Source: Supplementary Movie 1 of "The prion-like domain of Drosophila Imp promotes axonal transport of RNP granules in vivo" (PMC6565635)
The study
The authors study Drosophila Imp, an RNA-binding protein found in neuronal ribonucleoprotein (RNP) granules, and test what its C-terminal prion-like domain does in mushroom body γ neurons, which remodel their axons during metamorphosis.

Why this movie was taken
It is the unmutated reference for live imaging of Imp in axons. An intact brain from a G080-GFP-Imp pupa, 24 h after puparium formation, was dissected and kept in culture medium with insulin and ecdysone. The single grey-scale channel is GFP fused to Imp made from its own gene locus, so brightness reports Imp; other cells may express it too. The field is the proximal part of the γ axon bundle (peduncle); the bundle is not outlined in the frames. Along the axons, left to right is anterograde (away from the cell bodies) and right to left is retrograde. According to the methods, each frame is a maximum projection of three confocal planes 0.5 µm apart, corrected for bleaching. Images every 1.2 s; no clock is printed. Scale bar 10 µm.

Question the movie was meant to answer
How do GFP-Imp granules in the axon bundle behave over time, and does any position change have a preferred direction?

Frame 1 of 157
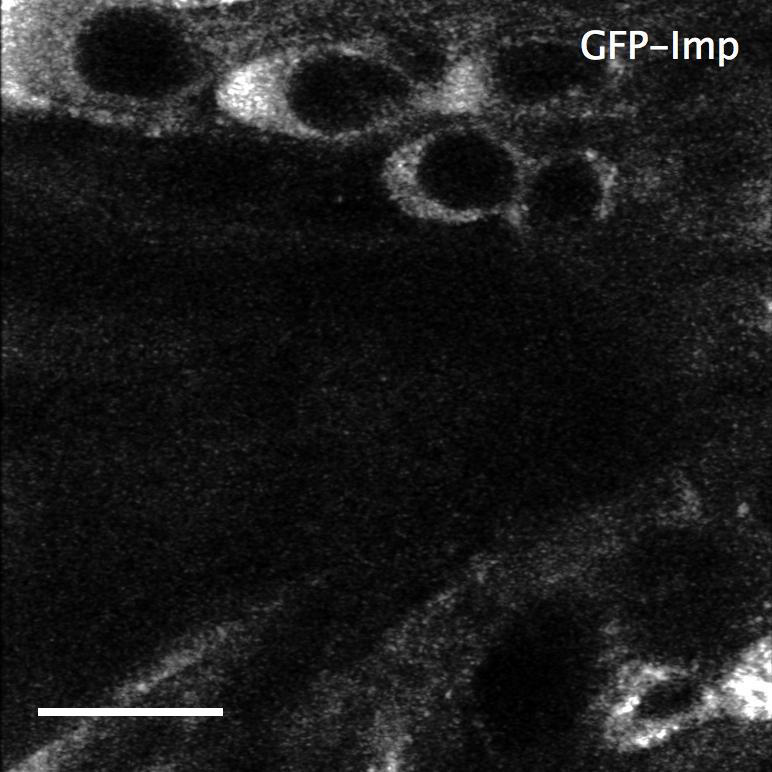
Mushroom body γ neurons prune and then regrow their axons during metamorphosis, and Imp helps them do it: earlier work showed that this RNA-binding protein enters γ axons at this stage, associates with mRNAs such as the one for the actin regulator profilin, and is needed for regrowth. Imp gathers with RNA into granules, which in axons can be carried by microtubule motors. Fly axonal microtubules mostly point plus-end outward, so kinesin would drive granules toward the tips and dynein back toward the cell bodies. This unmutated protein, made at its own locus, sets the reference for asking what the prion-like domain contributes.

At the start, Imp is abundant in the cytoplasm of cells flanking a broad dim territory, and their round nuclei, about 5 µm across, are nearly empty of it, so most Imp is cytoplasmic at steady state. These cells' identities are not marked; they could be neurons or glia. The dim territory is probably the γ bundle, where thin axons hold far less Imp than cell bodies. A faint spot just below the upper cells is a candidate granule, but it barely exceeds the noise. One frame cannot show whether it persists, moves or has a direction; successive frames must.

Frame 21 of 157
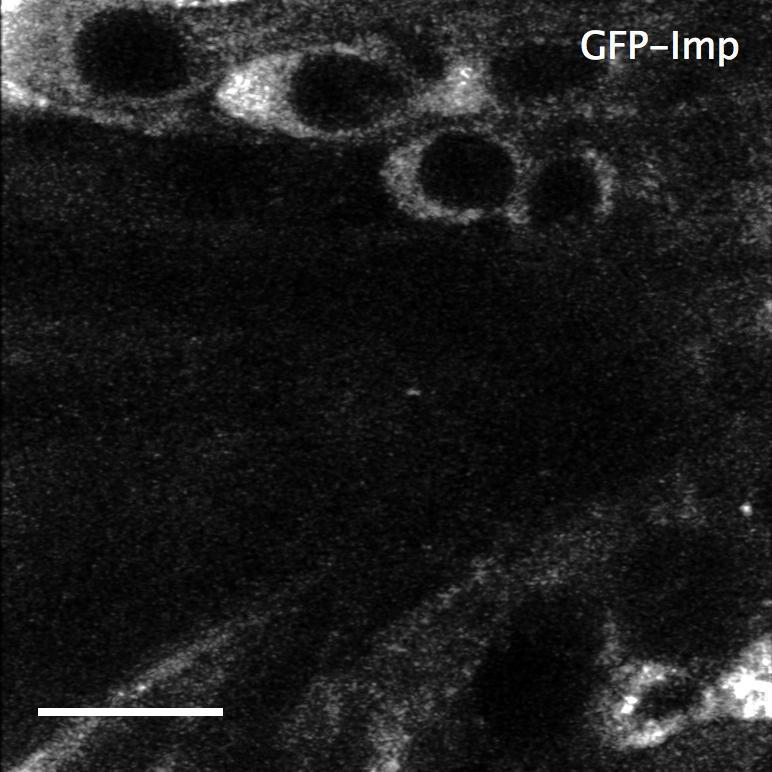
An Imp granule is now travelling along the axon bundle, away from the cell bodies. A compact GFP-Imp spot becomes clear in the middle of the dim territory about half way through this 24 s interval, then advances anterogradely by roughly 3 µm in about 8 s. It averages near 0.4 µm/s but goes in bursts, the fastest reaching about 0.75 µm/s just before it stops, and over the last two seconds it has begun to slip slightly back. Its nearly straight path in one direction fits motor-driven transport better than diffusion; kinesin on plus-end-out microtubules is the likely driver, though no motor is marked. This also supports reading the territory as axons. The granule may have entered the focal planes from above or below, so its appearance need not mean assembly there.

The candidate spot below the upper cells stays put, flickering close to the noise, so it is probably a real, non-moving particle. Another spot beside the lower flanking cells also holds its position. One moving granule cannot yet establish a directional bias.

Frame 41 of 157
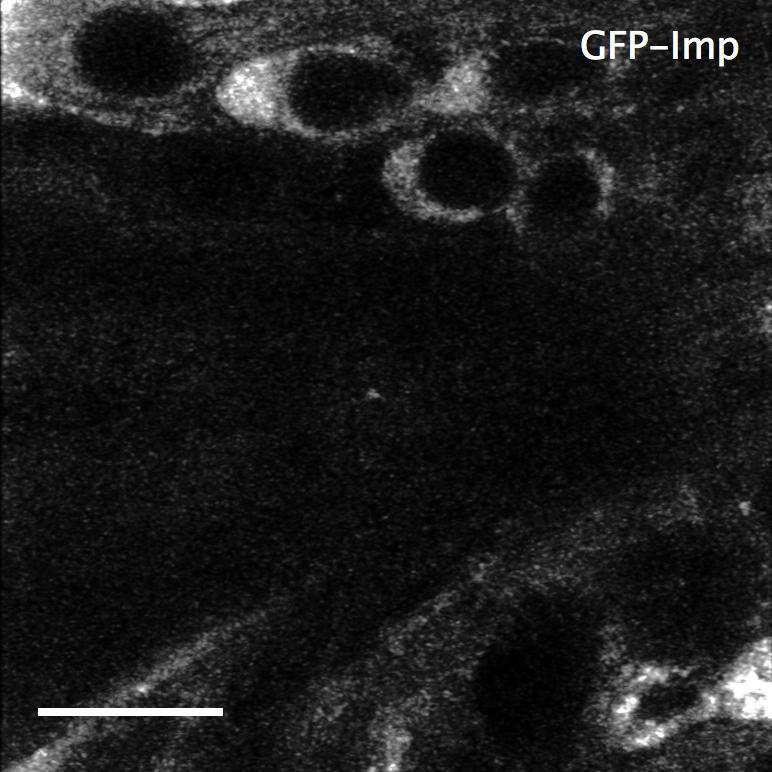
The clearest Imp granule in the axon bundle travels back and then turns outward again, while a second granule beside it runs outward. The first moves retrogradely about 3 µm in the first 12 s, near 0.25 µm/s, stalls for roughly 4 s, then advances anterogradely by about 1 µm and slows again, ending about 2 µm closer to the cell bodies. Runs this sustained, with a pause between them, fit microtubule transport better than free diffusion. If the axon's microtubules are mostly plus-end-out, the granule probably engages both kinesin and dynein, with their balance switching; no motor is marked.

The second granule, about 1 µm away on the upper-cell side, advances about 4.5 µm in 8 s, with a burst near 1 µm/s, then hovers. Two granules so close moving in opposite directions at once probably sit in different axons, so direction is set granule by granule, not for the whole bundle. A fainter granule near the upper edge starts inward, covering about 1.5 µm in the last 7 s.

The spots below the upper cells and by the lower cells stay put. Mobile and static particles coexist; net bias remains unsettled.

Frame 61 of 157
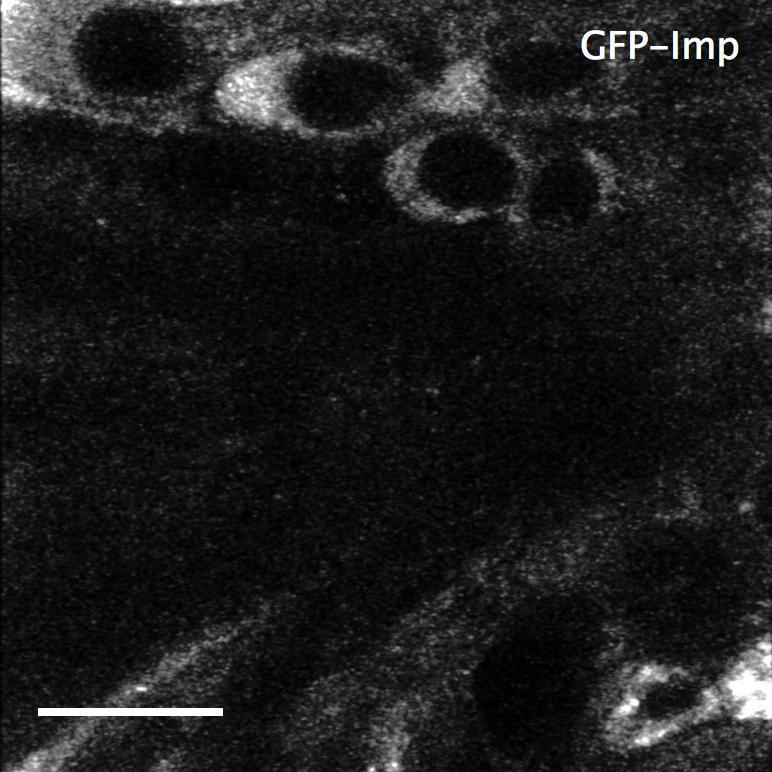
Several Imp granules are now under way in the bundle at once, in both directions. The first makes its longest anterograde run so far, about 3.5 µm along an almost straight path. It barely moves for the first 4 s, advances at around 0.2 µm/s, jumps about 1.2 µm in 2.4 s, then stops and dims. It ends over 1 µm beyond its frame-21 position, so its net movement is now modestly anterograde. The burst and abrupt stop suggest motors engaging and releasing. Its dimming could be loss of Imp, but drift out of the focal planes is simpler.

A third granule, nearer the lower flanking cells, runs anterogradely for about 5 µm in the last 11 s, close to 0.5 µm/s. Against these, the faint granule near the upper edge travels steadily inward, about 4.5 µm at 0.2 µm/s, as dynein would drive it. A faint one on the lower side moves about 4.5 µm inward and then appears to turn outward. The second granule mostly hovers. A new spot near the upper edge, on the cell-body side, holds still and then begins to creep outward.

The particles below the upper cells and beside the lower cells stay in place, so tissue drift cannot explain these runs. With inward and outward runs side by side, no population bias is evident yet.

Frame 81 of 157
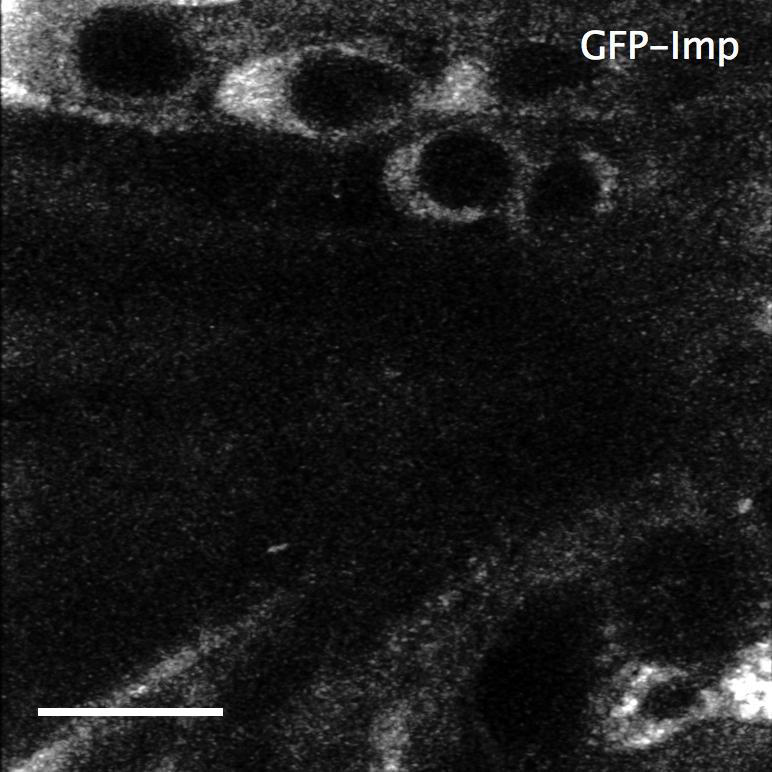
Another Imp granule begins an anterograde run along the γ bundle, in a track close to the lower flanking process, while two others turn back toward the cell bodies. This lower-track granule becomes clear just past the middle of the interval and covers about 3 µm in 11 s in steps: about 0.3 µm/s, then slow, then near 0.5 µm/s. The directed, stepwise path fits kinesin-type transport with changing opposition or numbers of active motors. It looks drawn out along its path, either from smear while it moves between projected planes or from its own shape.

The third granule advances another 3 µm, stalls for about 6 s, then runs back more than 5 µm at roughly 0.6 µm/s. The second leaves its hovering place and moves about 4 µm toward the cell bodies, near 0.5 µm/s, to mid-bundle. These quick reversals suggest that granules carry both motor types, or exchange them at stalls. The spot near the upper edge completes about 2 µm outward before it is lost. The inward-moving granule near that edge goes about 2 µm further and may then turn outward. The first granule becomes too faint to follow after about 6 s.

The particles near the upper and lower cells stay in place. Runs in the two directions are now too mixed for a clear bias.

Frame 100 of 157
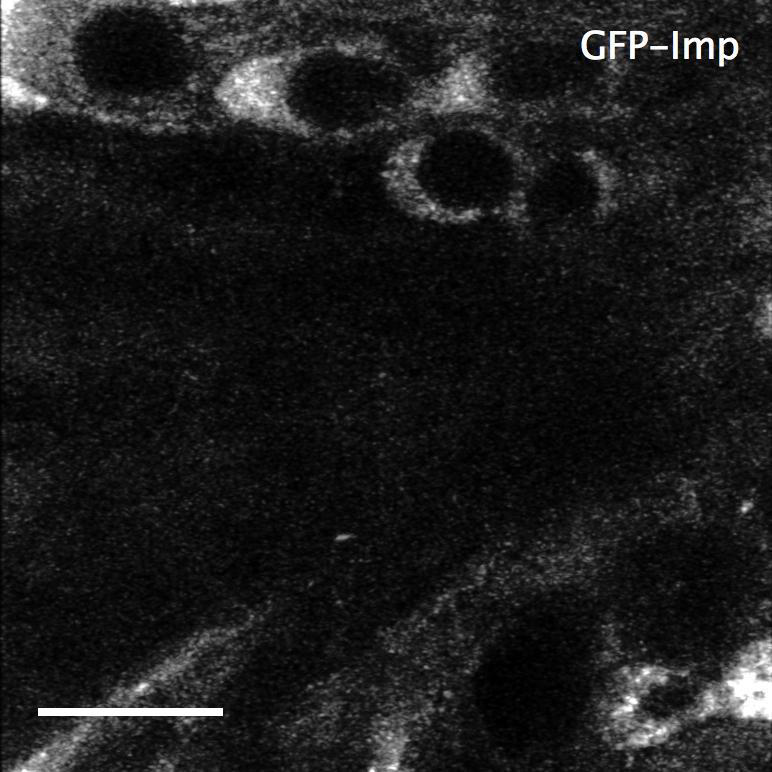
The lower-track Imp granule keeps advancing anterogradely, but in a stop-and-go pattern. It stalls for about 7 s with only slight jitter, jumps about 3 µm in about 6 s (averaging close to 0.55 µm/s), then halts for the last 10 s, ending about 3.6 µm further from the cell bodies. A fast run between pauses fits motors, probably kinesin, engaging and then releasing or being held back, whether by dynein or by an obstacle in a thin axon. Unlike the first three granules, it shows no sustained reversal.

It stays elongated along its path even when stalled, so motion smear alone does not explain its shape. Imp is probably spread along an elongated granule, or in two touching ones, too close to resolve.

The faint mid-bundle spot is the second granule, at the end of its inward run: it slips perhaps 0.5 µm further retrogradely and then stays parked. It looks brighter than while it was moving, probably because it is better in focus. The particle beside the lower cells is still fixed. One granule's outward gain is thus matched by another that has gone back to about where it was first seen.

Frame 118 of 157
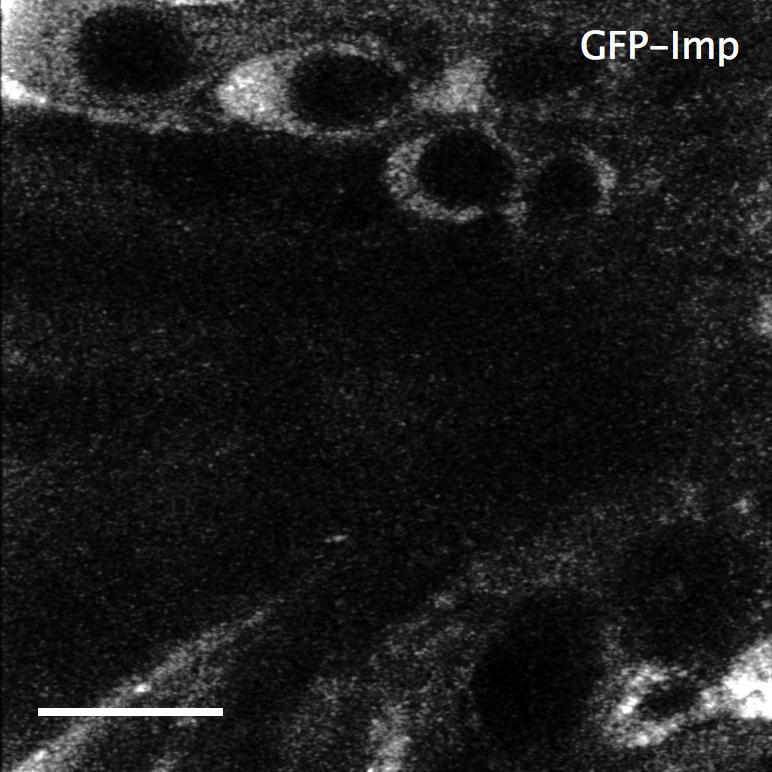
The lower-track Imp granule has paused for the whole interval, bringing its stop to about 30 s. It stays within roughly 0.4 µm of where its outward run ended, with a slow creep toward the cell bodies too small to call a retrograde run.

Staying so still suggests the granule is held in place: perhaps docked on microtubules or other structures, gripped by opposing motors, or wedged in a thin axon. A granule freely diffusing in cytoplasm would probably have wandered further. Transport is therefore intermittent, and this granule keeps nearly all its anterograde gain. Its brightness fluctuates without lasting loss and it remains elongated, so it is not disassembling.

The second granule, at mid-bundle, holds its place for about half the interval and then sets off retrogradely, moving about 1.4 µm in 6 s before it is lost in the noise. A pause of about 30 s thus ended in renewed inward movement, probably by dynein, which shows that a long stop need not be permanent. At the end a faint spot appears at the lower-side edge of the bundle, well beyond the paused granule; it has no path yet. The evidence for an outward bias is slightly weaker.

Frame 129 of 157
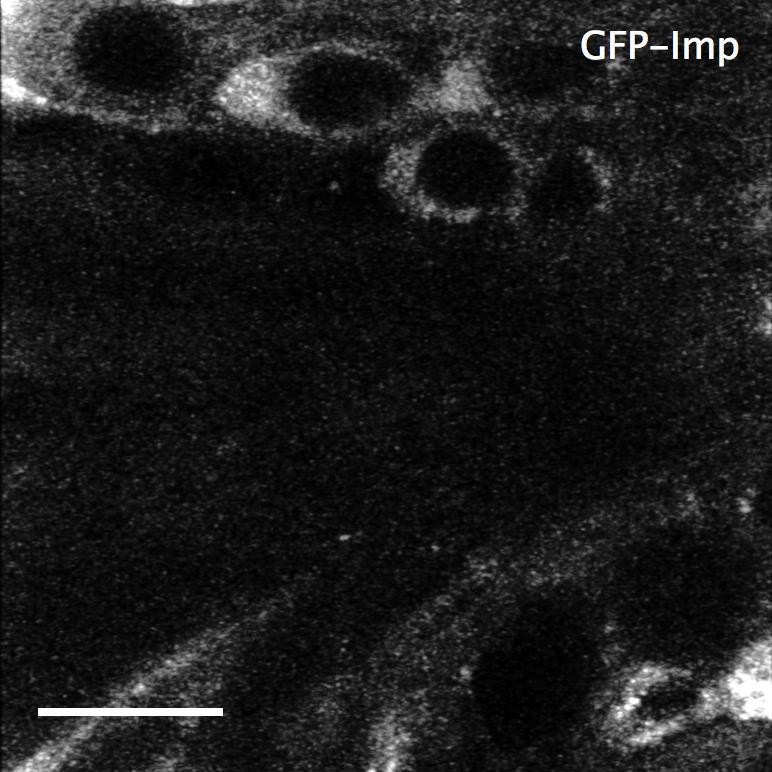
An Imp granule now moves toward the cell bodies on the lower side of the bundle, while its neighbour stays parked. The faint spot at the edge of the bundle slips about 1 µm retrogradely in the first 4 s, then creeps another 0.8 µm and hovers, ending about 5 µm anterograde of the parked granule in an adjacent track. Its steady inward path fits dynein-driven transport with pauses.

The lower-track granule stays paused for another 13 s, extending its stop to about 45 s. It shifts no more than about 0.5 µm, slightly anterograde, most of it early, and then holds still, so the slow creep toward the cell bodies did not become a retrograde run. A long pause with the outward gain kept still fits tethering, balanced motors or an obstacle in the axon, which this movie cannot separate.

That granule ends shorter, mainly because its trailing end no longer shows. If two granules were touching, one may have left focus; an elongated granule tilting or compacting is also possible, and noise could contribute. Part of its apparent advance may come from this change of shape.

The particle below the upper cells is clear again and nearly stationary. A retrograde mover joins the tally, so the evidence for outward bias weakens a little.

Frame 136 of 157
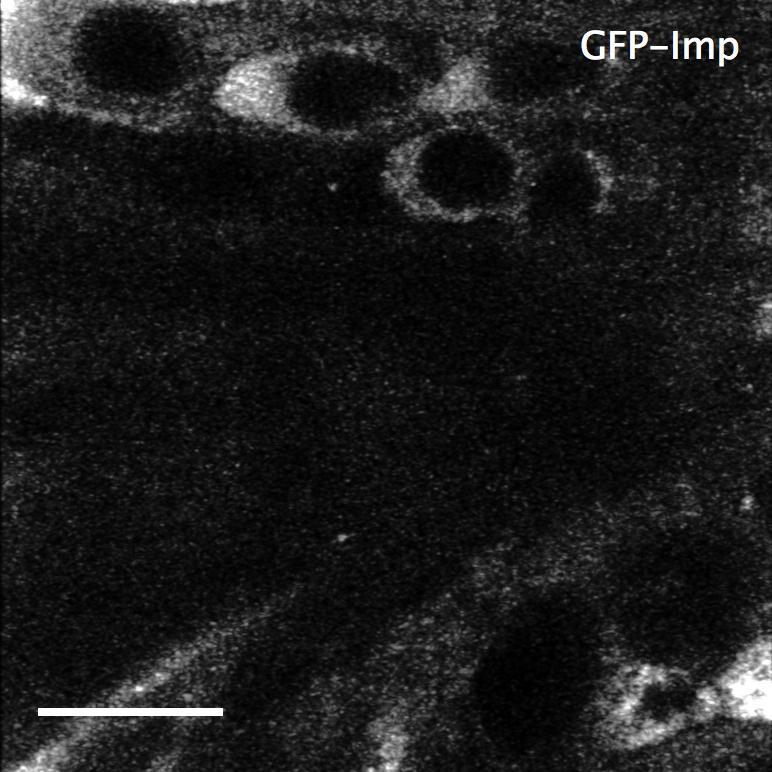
Two Imp granules now run in opposite directions on either side of the bundle, while the lower-track granule stays parked. The inward-moving granule leaves its hovering place and goes about 3 µm toward the cell bodies in 8 s, reaching roughly 0.5 µm/s, in a track close beside the parked one. Toward the middle of the bundle a new granule becomes clear about half way through and moves anterogradely by about 2 µm in 5 s, near 0.4 µm/s. The simplest reading is dynein driving one and kinesin the other, with the two probably in different axons.

The parked granule's stop reaches about 53 s with nearly all of its outward gain kept. Its displacement is only about 0.1 to 0.2 µm, so there is no sign of either motor winning. It remains compact and visible, so the pause is not a matter of losing Imp. Because its neighbours move freely, the hold must be local to this granule or its axon. Stable anchoring or a block in a thin axon seems somewhat more plausible than a brief tug-of-war, though the movie cannot show which.

One inward and one outward run leave the directional balance about even here.

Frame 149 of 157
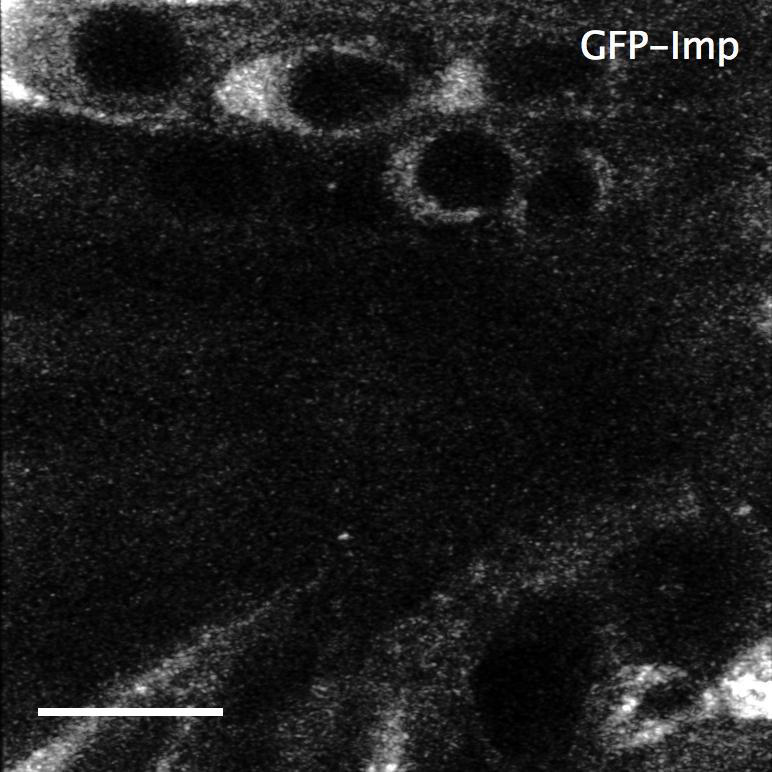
The outward-running Imp granule at mid-bundle makes the fastest sustained run so far, about 3 µm in under 4 s, near 0.8 µm/s, before it vanishes, probably by leaving the focal planes. That speed and direction fit kinesin-type transport. On the lower side, the inward-moving granule continues about 1.2 µm retrogradely in 5 s until it lies about 1 µm from the parked one, in its own track. It may then drift slightly back, but other faint spots nearby make its later path uncertain.

The lower-track granule remains held for another 16 s, so its stop now exceeds a minute with its outward gain intact. It shifts by only about 0.1 µm, no more than the noise in its position, and stays compact and visible throughout. So long a hold further favours docking or a lasting obstacle over fluctuating motors, but strong, evenly opposed motors remain possible.

The particle beside the lower flanking cells creeps about 0.4 µm toward those cells, across the axon direction. That is too slow and misdirected for an axonal transport run, and the particle below the upper cells barely moves, so slight local tissue shift or loose confinement is likelier.

The movie adds outward and inward movement together again, so any outward bias is still modest.

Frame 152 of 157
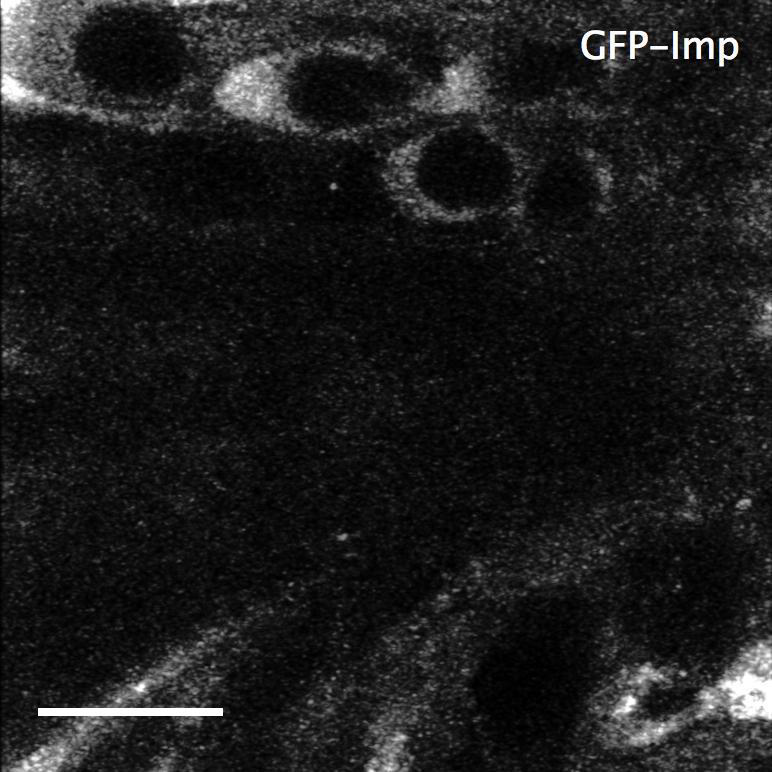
The lower-track Imp granule is still held in the axon bundle, its stop now a little over 70 s with the outward gain kept. Over these 3.6 s it shifts by no more than about 0.1 µm. It dims, but so brief a change could be focus or noise and does not show that Imp is leaving it. Neither motor direction takes over, so anchoring or an obstacle remains the likelier reading.

The particle beside the lower flanking cells moves about 0.3 to 0.4 µm back away from those cells, mostly at the end, undoing much of its earlier creep. The paused granule and the particle below the upper cells do not shift with it, so loose local confinement now fits better than tissue drift.

No clear new run appears, so the population's directional bias remains unsettled.

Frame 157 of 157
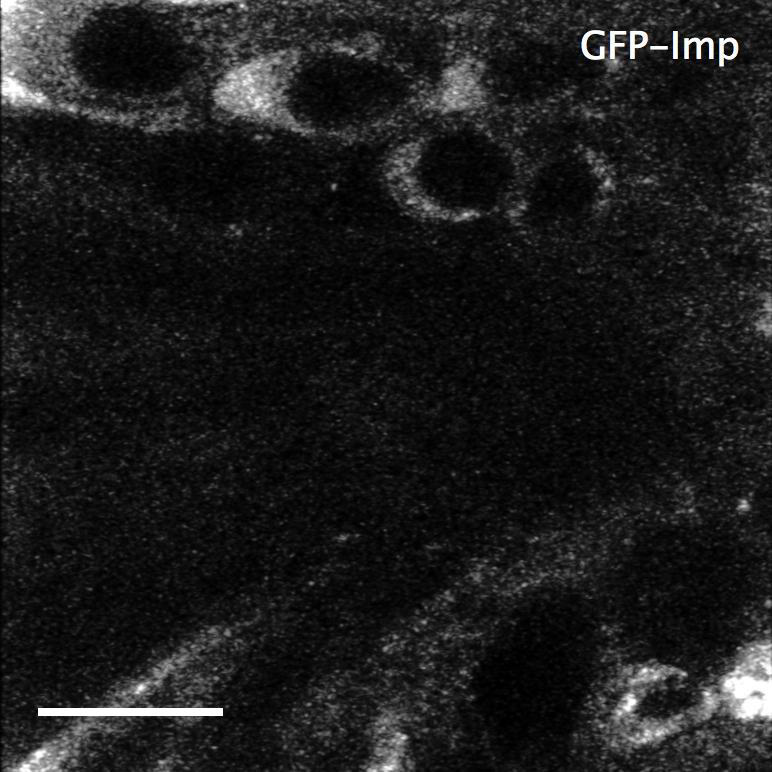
A further Imp granule probably starts an anterograde run in the last moments of the movie. A faint spot appears near the upper edge of the γ bundle, on the cell-body side, and advances about 2 µm in 2.4 s, first near 1.2 µm/s and then about half that. This orderly, fast shift fits kinesin-driven transport, with the granule probably entering focus already moving. It is seen clearly at only three time points, so spots that are not the same granule remain possible.

The lower-track granule stays in place, extending its stop to about 78 s. It dims and looks slightly drawn out along its path, without net displacement, so it is still held, with focus or noise explaining the change. The particles below the upper cells and beside the lower cells also hold position, ruling out tissue drift.

Over the movie, granules have moved both ways: four, and probably this fifth, went outward overall, two went inward overall, and three reversed and gave back most or all of their displacement. That leans toward an anterograde bias, but a firm conclusion needs many more tracks.

